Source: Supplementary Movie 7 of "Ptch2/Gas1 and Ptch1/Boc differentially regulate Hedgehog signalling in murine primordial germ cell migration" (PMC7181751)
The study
The authors examine how Hedgehog signalling acts on primordial germ cells (PGCs), the precursors of eggs and sperm, around the stage when they travel to the genital ridges of the mouse embryo. They use embryo slices, dispersed cultures and biochemistry.

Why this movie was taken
It is one of six films (Movies 5-10) of a random motility assay comparing solvent, Hedgehog agonists, Hedgehog antagonists and an inactive control compound. Genital ridges from E10.5 Stella-GFP embryos were dissociated into single cells and plated on a mitomycin-treated NIH3T3 feeder layer, with no directional source of signal. This film is the culture given recombinant Shh-N protein, a Hedgehog ligand (listed as 40 µM, which may be an error). Green: Stella-GFP, marking PGCs. Grey: apparently transmitted light, showing the other cells. Single panel, laser scanning confocal, one frame every 15 min for about 16 h (64 frames). No printed clock or scale bar.

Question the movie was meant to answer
How do individual PGCs move, in speed and path length, when Shh-N is present in the medium?

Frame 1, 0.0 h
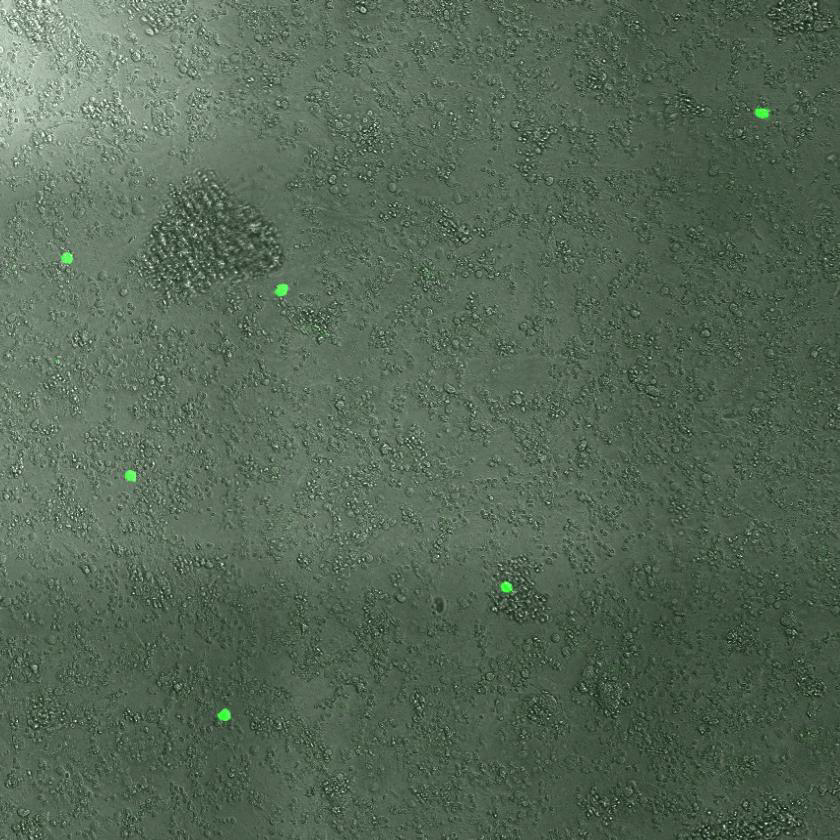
Six Stella-GFP-positive primordial germ cells (PGCs) lie far apart among unlabelled cells, so each can be followed individually. At E10.5, mouse PGCs are finishing their journey from the hindgut through the mesentery into the genital ridges. From other work, they crawl using actin and myosin, with guidance and survival cues such as Kit ligand (PMC3188585) and CXCL12 from surrounding somatic cells.

Dissociation has removed that tissue layout. The PGCs now rest on NIH3T3 fibroblasts, which mitomycin keeps from dividing and which provide adhesion and probably survival factors. The granular clumps and small round bodies are probably ridge somatic cells, aggregates and debris; the flat feeder cells are hard to resolve.

Shh-N binds Patched, which relieves its inhibition of Smoothened. Mouse PGCs are reported to lack primary cilia and to respond through Ptch2 and Gas1, activating CREB and Src within minutes rather than relying on Gli; the ciliated neighbours use the Gli route (PMC10387110). NIH3T3 cells also respond to Hedgehog, so an indirect effect through the feeder is possible. Because the ligand is supplied without a directional source, the assay tests motility rather than guidance.

At this point the PGCs are compact, mostly round to slightly elongated, with no long protrusions resolved. One sits near a large aggregate and another on a smaller clump. A second small clump, beside the large aggregate, already holds faint GFP specks, possibly PGC debris. Their shape alone cannot show whether the PGCs are migrating.

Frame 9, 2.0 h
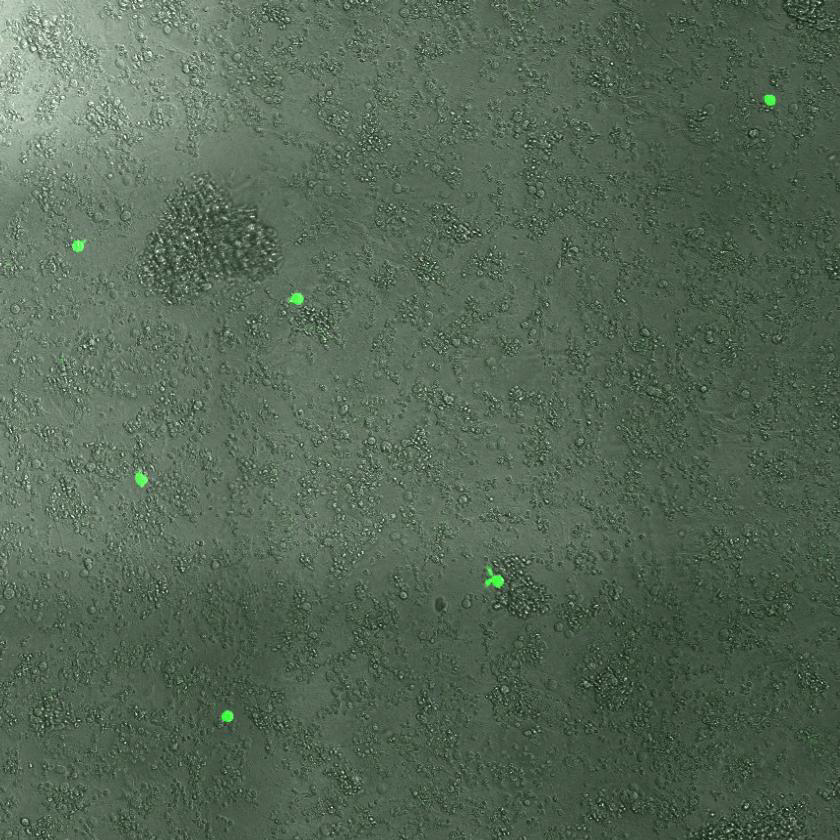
Most PGCs are now actively crawling, which their shapes alone could not show at the start. Four have shifted by roughly a cell diameter or more, in differing directions, while the large aggregate stayed put, so stage drift does not explain it. One moved away from that aggregate to the edge of the small clump beside it. The PGC at upper right travelled outward for about an hour, then partly doubled back, so its path is longer than its net displacement. The lowest PGC barely moved.

Several cells elongate and round up again, as though repeatedly protruding, gripping and contracting, probably through actomyosin. The PGC on the other small clump has shifted to its edge and, from about 1.2 h, extends a forked process outward. This could be exploratory protrusion or blebbing, though shed fragments are also possible.

The varied headings fit a uniform ligand, but this film alone cannot attribute the motility to Shh-N; that needs the solvent comparison.

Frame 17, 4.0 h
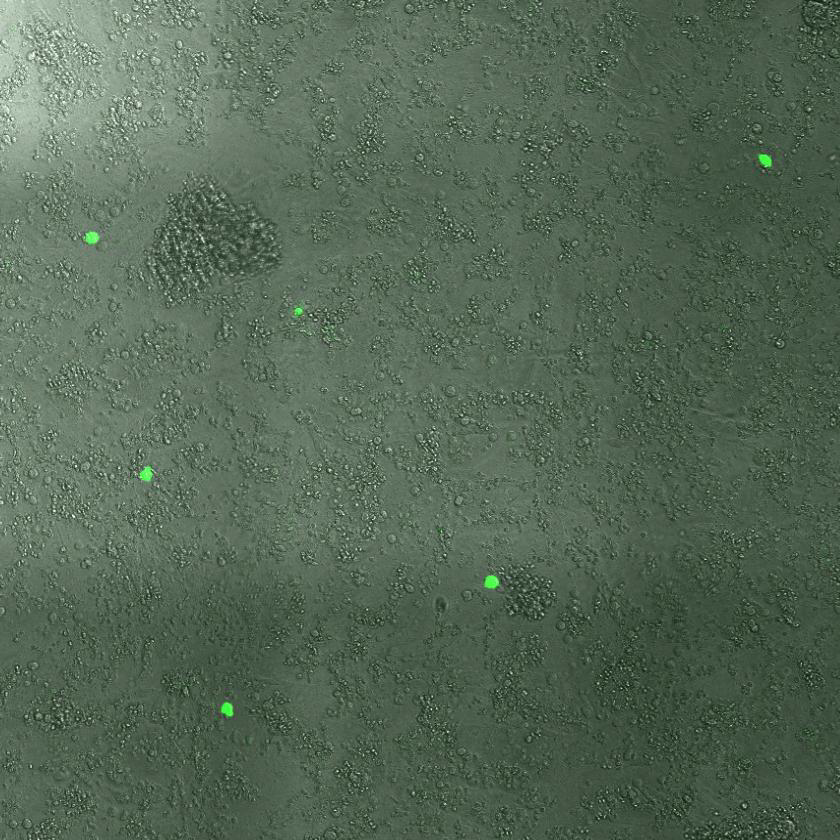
The PGCs are now behaving very differently from one another under the same uniform ligand. The upper-right cell has switched to a sustained run of about five cell diameters. It moved fastest after 3.2 h, when it was stretched and polarised, and slowed by 4.0 h. This probably reflects a stable front-rear axis, with actin advancing the front and myosin retracting the rear. The leftmost PGC put out a brief process, then moved about one diameter toward the large aggregate. The middle-left PGC jumped about a diameter near 2.2 h and drifted back, and the lowest stayed put.

The forked process on the PGC at the lower clump became one long extension by 3.0 h, then withdrew, leaving a round cell nearly in place. This favours a retractable protrusion over shed fragments: it probed without gaining enough traction to travel.

The PGC that began near the large aggregate collapsed abruptly between 2.8 and 3.0 h, losing about half its GFP-positive area and leaving a bright remnant with a dimmer fragment beside it. Apoptotic fragmentation is likely, though partial loss of focus is possible. The faint GFP specks in the adjoining clump were there from the start, so they do not by themselves show that this cell broke up. Its later track should not count as migration.

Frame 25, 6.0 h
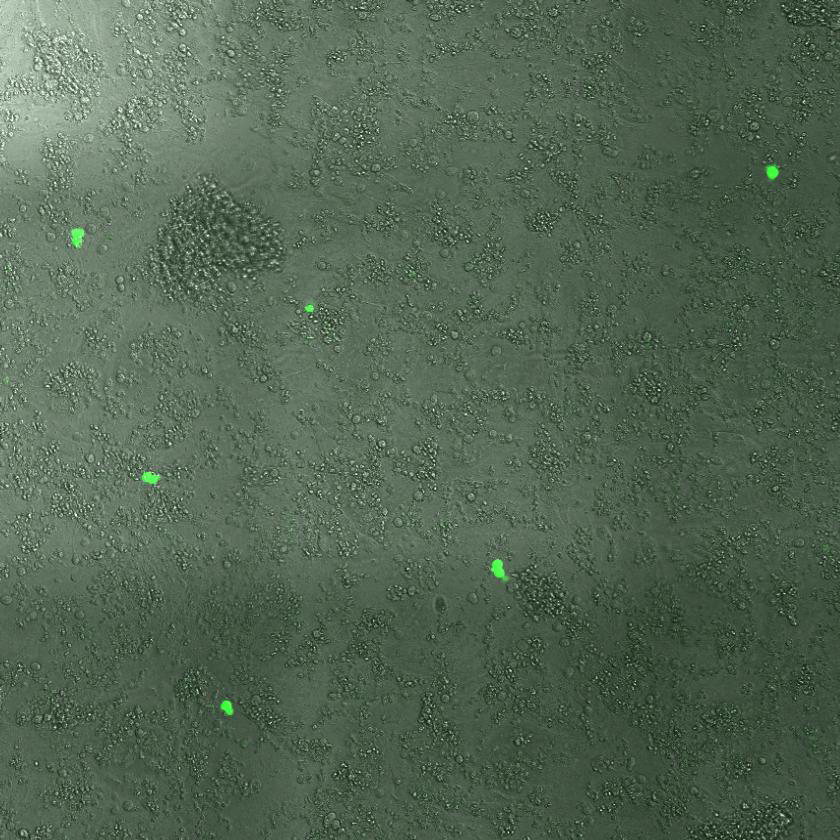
Two PGCs turn from single round bodies into touching doublets within about 15 min of each other, which looks like two divisions beginning. The leftmost was round at 4.2 h and two similar, touching round lobes at 4.5 h; the PGC at the lower clump was compact at 4.0 h, lobed by 4.2 h and clearly two-lobed by 4.5 h. A rounded cell resolving into two lobes this quickly fits cytokinesis with sisters staying attached. Blebbing, a contracted waist, or two PGCs that had been stacked remain possible, since no chromosomes are visible and no daughters separate.

Both doublets also moved. The leftmost reversed, shifting about a diameter away from the large aggregate, and turned its long axis by 6.0 h, which argues against steady attraction to that aggregate. The doublet at the lower clump travelled about one diameter while the clump itself slid the other way; it ends with a faint tail toward the clump, either a rear attachment or a new protrusion.

The upper-right cell ended its sprint and crept only about one diameter, as if its front-rear polarity had weakened. The middle-left cell becomes faintly two-lobed while barely moving, and the lowest stays put. The suspected remnant stayed small, making temporary focus loss less likely. Its late shift could be passive carriage by neighbouring cells.

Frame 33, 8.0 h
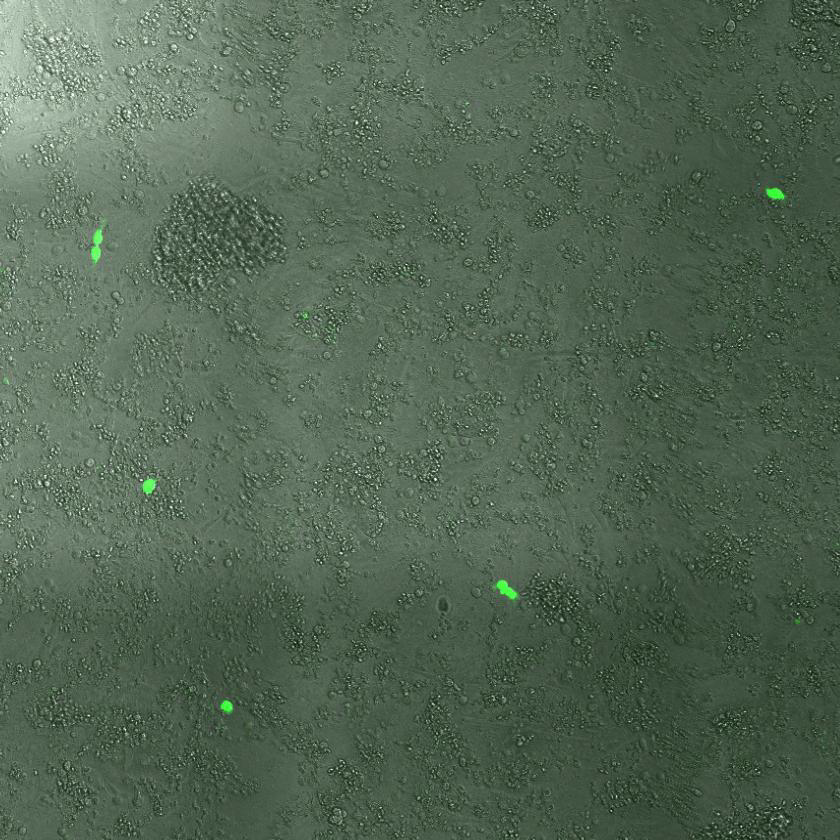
The leftmost PGC has probably completed a division: the doublet that formed at 4.5 h parted by 6.5 h into two smaller Stella-GFP bodies. By 7.0 h they lay more than a body width apart, each with its own process, and by 7.8 h they had met again, ending end to end at 8.0 h, each drawn out along the shared axis. PGCs do divide while being filmed in slice culture (PMC10387110). Separation of two adherent PGCs remains possible, since no mitotic chromosomes are visible. Sister PGCs can stay adherent or bridged in other work, but no bridge is resolved here while they are apart. Tracks should split at this event.

The doublet at the lower clump has not separated. It travelled over one diameter back toward that clump, repeatedly extending the tail on its clump side and then filling it into a broad lobe, so the tail acts as a forward protrusion rather than a rear attachment.

The upper-right PGC crept over one diameter while its long axis turned; the middle-left and lowest cells mainly changed shape. The remnant's GFP faded further, supporting death.

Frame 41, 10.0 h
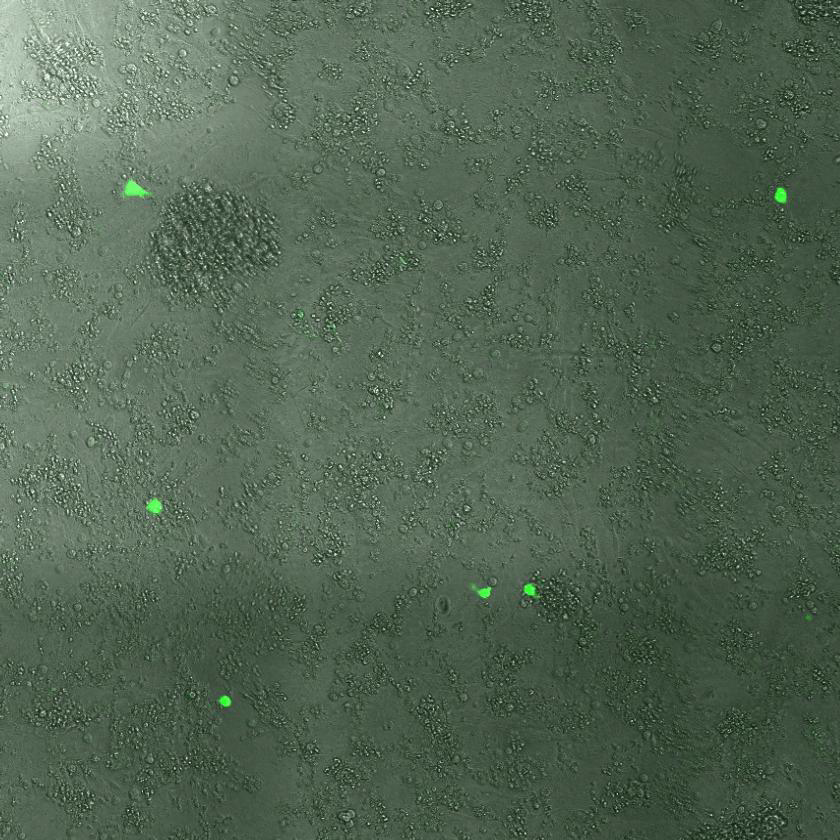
Two PGC pairs, each probably sisters, now account for most of the movement, and they do opposite things. At the lower clump, the doublet stretched by 8.8 h and resolved by 9.2 h into two smaller Stella-GFP bodies, now three to four body widths apart. The clump-side body moved about two diameters, round onto the clump's edge, while the other crawled about one diameter outward behind a pointed process, so both appear viable. Division is the likeliest origin. Its lobes appeared from 4.2 h, so the daughters would have stayed attached for about five hours after their first cleavage; two PGCs attached earlier could also explain it.

The leftmost pair instead drew together into one compact outline by 8.5 h. It had been two clearly separated bodies for about an hour with no GFP resolved between them, so a single cell stretched around a thin waist is unlikely. Two tightly apposed sisters, or sisters rejoined through an unresolved bridge, fit better. As one outline it then travelled four to five diameters past the large aggregate, extending and swapping pointed protrusions, probably actin-driven.

The middle-left PGC advanced over one diameter behind a brief leading process, then rounded. The upper-right and lowest cells barely moved.

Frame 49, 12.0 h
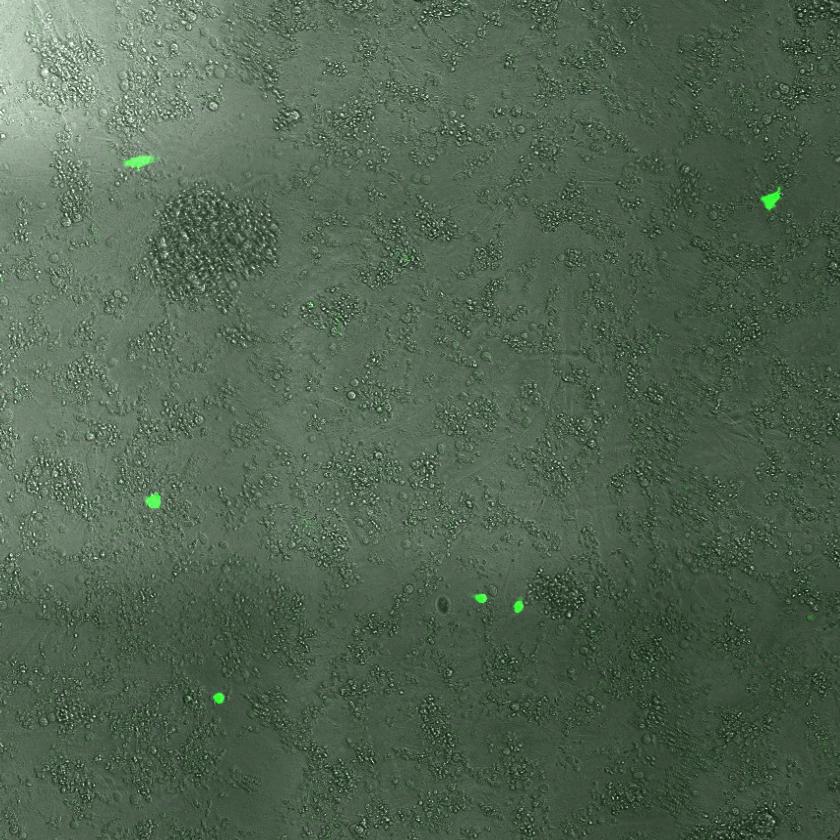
The PGCs are redistributing their activity: the two recent travellers slow, while two quieter cells become active. The leftmost PGC body crept about two diameters past the large aggregate until about 11.2 h, then stalled, stretched roughly across its earlier path. Opposing ends may have been pulling against each other without a dominant front. It kept a single outline and polarised as one unit throughout; if two sisters are present, they are moving as one, and GFP alone cannot count the cells inside.

At the lower clump, the outward-crawling PGC withdrew its process and nearly stopped. Its probable sister now left the clump: it stretched by 10.8 h, extended a process away at 11.0 h, and its body had followed by 11.2 h, before slipping partly back. This sequence fits protrusion, grip and contraction, and the independent behaviour supports two separate viable cells.

The upper-right PGC lengthened and swapped pointed processes from 11.0 h but gained less than one diameter, so protrusive activity alone does not produce efficient travel. The middle-left and lowest PGCs shifted little.

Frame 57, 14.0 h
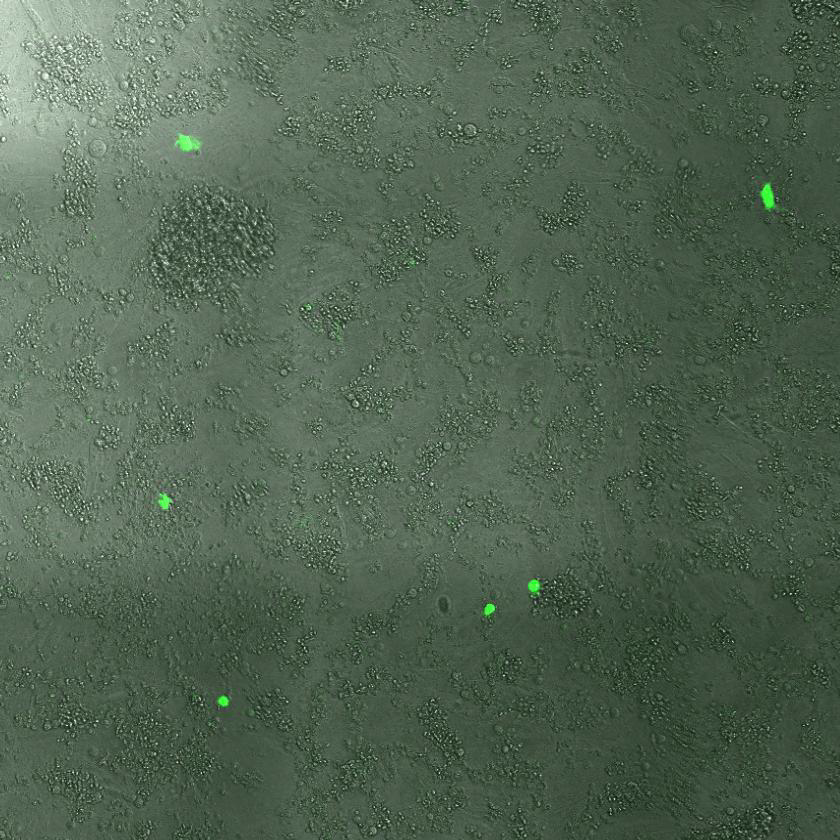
The leftmost PGC body resolves its earlier stall and becomes the main traveller again, as though one of its opposing ends finally won. It reached forward at 12.8 h, and by 13.0 h its stretched body had gathered toward that end, which fits rear release with actomyosin contraction. It covered about four diameters over the interval, skirting the large aggregate. It turned its axis by 13.8 h and bore several short processes by 14.0 h, so its polarity is probably being reset again.

The PGC that had left the lower clump extended a process back toward it at 12.2 h and reached its edge by 12.5 h. It probed along the clump with a long process at 13.0 h, stretched the opposite way, outward, at 13.5 h, then slid along the edge and rounded, perhaps held by adhesion. Its probable sister crept about one diameter independently.

The upper-right PGC kept reorienting its processes with almost no net travel. The middle-left became lobed while shifting under a diameter, from protrusion, blebbing or possibly early stress. The lowest PGC stays round but keeps its GFP, suggesting it is intact but unpolarised.

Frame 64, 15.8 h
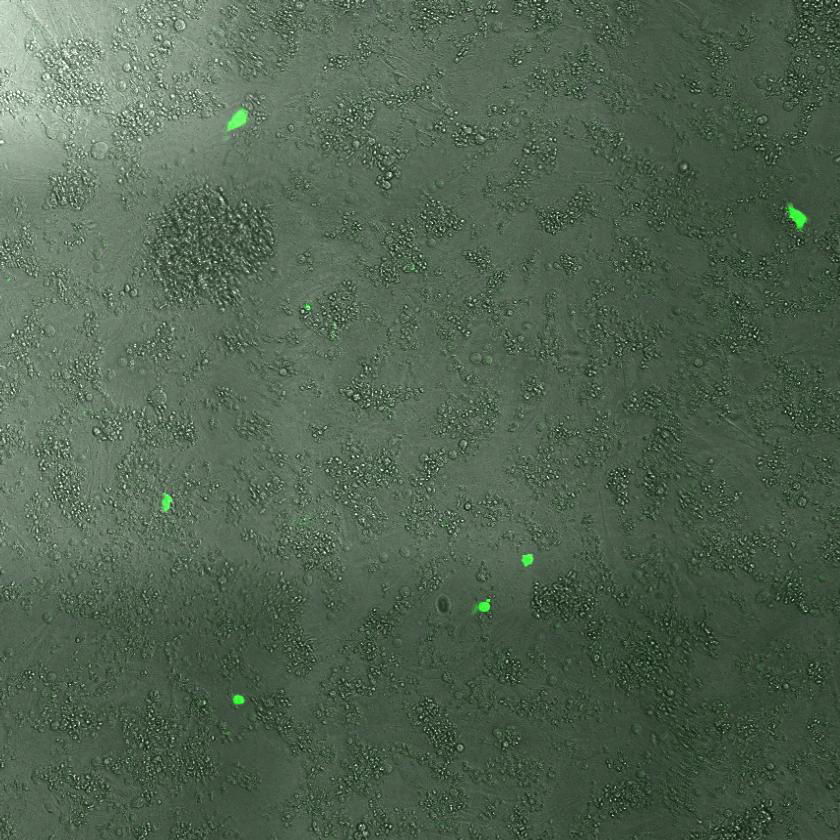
The PGCs keep alternating between anchorage and bursts of movement to the end of the film. The upper-right cell, which had been reorienting without travelling, stretched by 14.5 h with processes at both ends. By 15.0 h it had gathered toward the outer end, gaining nearly two diameters, which fits rear release and actomyosin contraction. It then swapped processes with little further travel.

The PGC on the lower clump left its edge between 14.5 and 15.0 h, moving about two diameters before nearly stopping, so its adhesion was reversible. Its probable sister put out short processes but stayed nearby. The leftmost PGC body travelled over four diameters, partly around and partly away from the large aggregate, with another stretch-and-gather step between 14.8 and 15.0 h.

The lowest PGC finally shifted, slowly and steadily, by just over one diameter while staying round; passive carriage is as plausible as amoeboid crawling. The middle-left cell stayed lobed, nearly stationary and intact, making early death less likely.

Ligand exposure alone therefore does not set a common speed; whether Shh-N raises motility needs the control films.

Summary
PGCs crawl by cycles of protrusion, adhesion and contraction, probably actomyosin-driven. Here they did so on fibroblasts with Shh-N in the medium and no imposed gradient. Six isolated cells began compact and soon diverged. The upper-right PGC ran about five cell diameters between 2 and 4 h, then mostly reoriented its processes until a shorter advance near 15 h. The leftmost PGC shuttled early, became a doublet at 4.5 h and two separate bodies at 6.5 h, then one outline again by 8.5 h, which travelled furthest, with a stall near 12 h. The PGC at the lower clump probed, became two-lobed from 4.2 h, then resolved by 9.2 h into two independently moving bodies, probably sisters. The middle-left PGC moved slowly, and the lowest stayed mostly round and near its start. The PGC beside the large aggregate collapsed to a remnant between 2.8 and 3.0 h, probably through apoptosis. Speed and polarity therefore varied both between cells and within each cell over time.

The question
Partly. With Shh-N present, PGCs move intermittently, in varied directions and over very unequal distances. Comparing 0.0 with 15.8 h, net displacement is roughly 17 cell diameters for the leftmost, eight to nine for the upper-right, three to four for the middle-left and under two for the lowest. The separated bodies at the lower clump finish two to three diameters from the parent's start. Total paths are longer: roughly 29, 26, 14 and 7 diameters in the same order, and 27 for the lower-clump PGC followed into its clump-side daughter. That is about 0.4 to 1.8 diameters per hour, averaging about 1.3. Tracked the same way, and assuming equal magnification, single films gave about 1.1 in solvent and in purmorphamine, 0.9 in tomatidine and in cyclopamine, and 0.7 in vismodegib. Shh-N is highest, but the ranges overlap widely (solvent 0.8 to 1.7), and each film has only four to eight tracks. Other work from a similar co-culture reports about 30% more PGC movement with Shh-N, and that Hedgehog is not a chemoattractant for mouse PGCs (PMC10387110). This film fits that but cannot establish it. Absolute speeds need a scale, and 15-min sampling misses short excursions.

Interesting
1. The leftmost and lower-clump PGCs became doublets within about 15 min of each other, then behaved differently: one pair parted at 6.5 h but rejoined as one outline by 8.5 h, the other stayed attached until 9.2 h and then separated for good. Delayed separation of sisters, or renewed adhesion between them, could explain this; an open gap makes extreme stretching of one cell unlikely. Confidence in the shape sequence is high; in division, moderate; in fusion versus apposition, low. Nuclear and membrane reporters with faster z-stacks would decide.

2. The leftmost PGC's late path (8.0, 12.0 and 15.8 h) curves around the large aggregate, staying roughly seven to nine cell diameters from its centre. Aligned feeder cells or matrix, or a secreted cue, might steer it; with one cell, chance is quite possible, so confidence is low. Tracking many PGCs around aggregates, with feeder actin and matrix labelled, or around inert beads, would test this.

3. PGCs sharing one medium ranged from sustained runs to near immobility. Differences in Hedgehog responsiveness, cell-cycle stage, health or local adhesion could explain this. The variation is clear, its cause unknown. Because PGCs are reported to signal through CREB and Src rather than Gli (PMC10387110), reporters of those pathways and of the cell cycle combined with tracking, and Smoothened-deficient PGCs or feeders, would separate these possibilities.

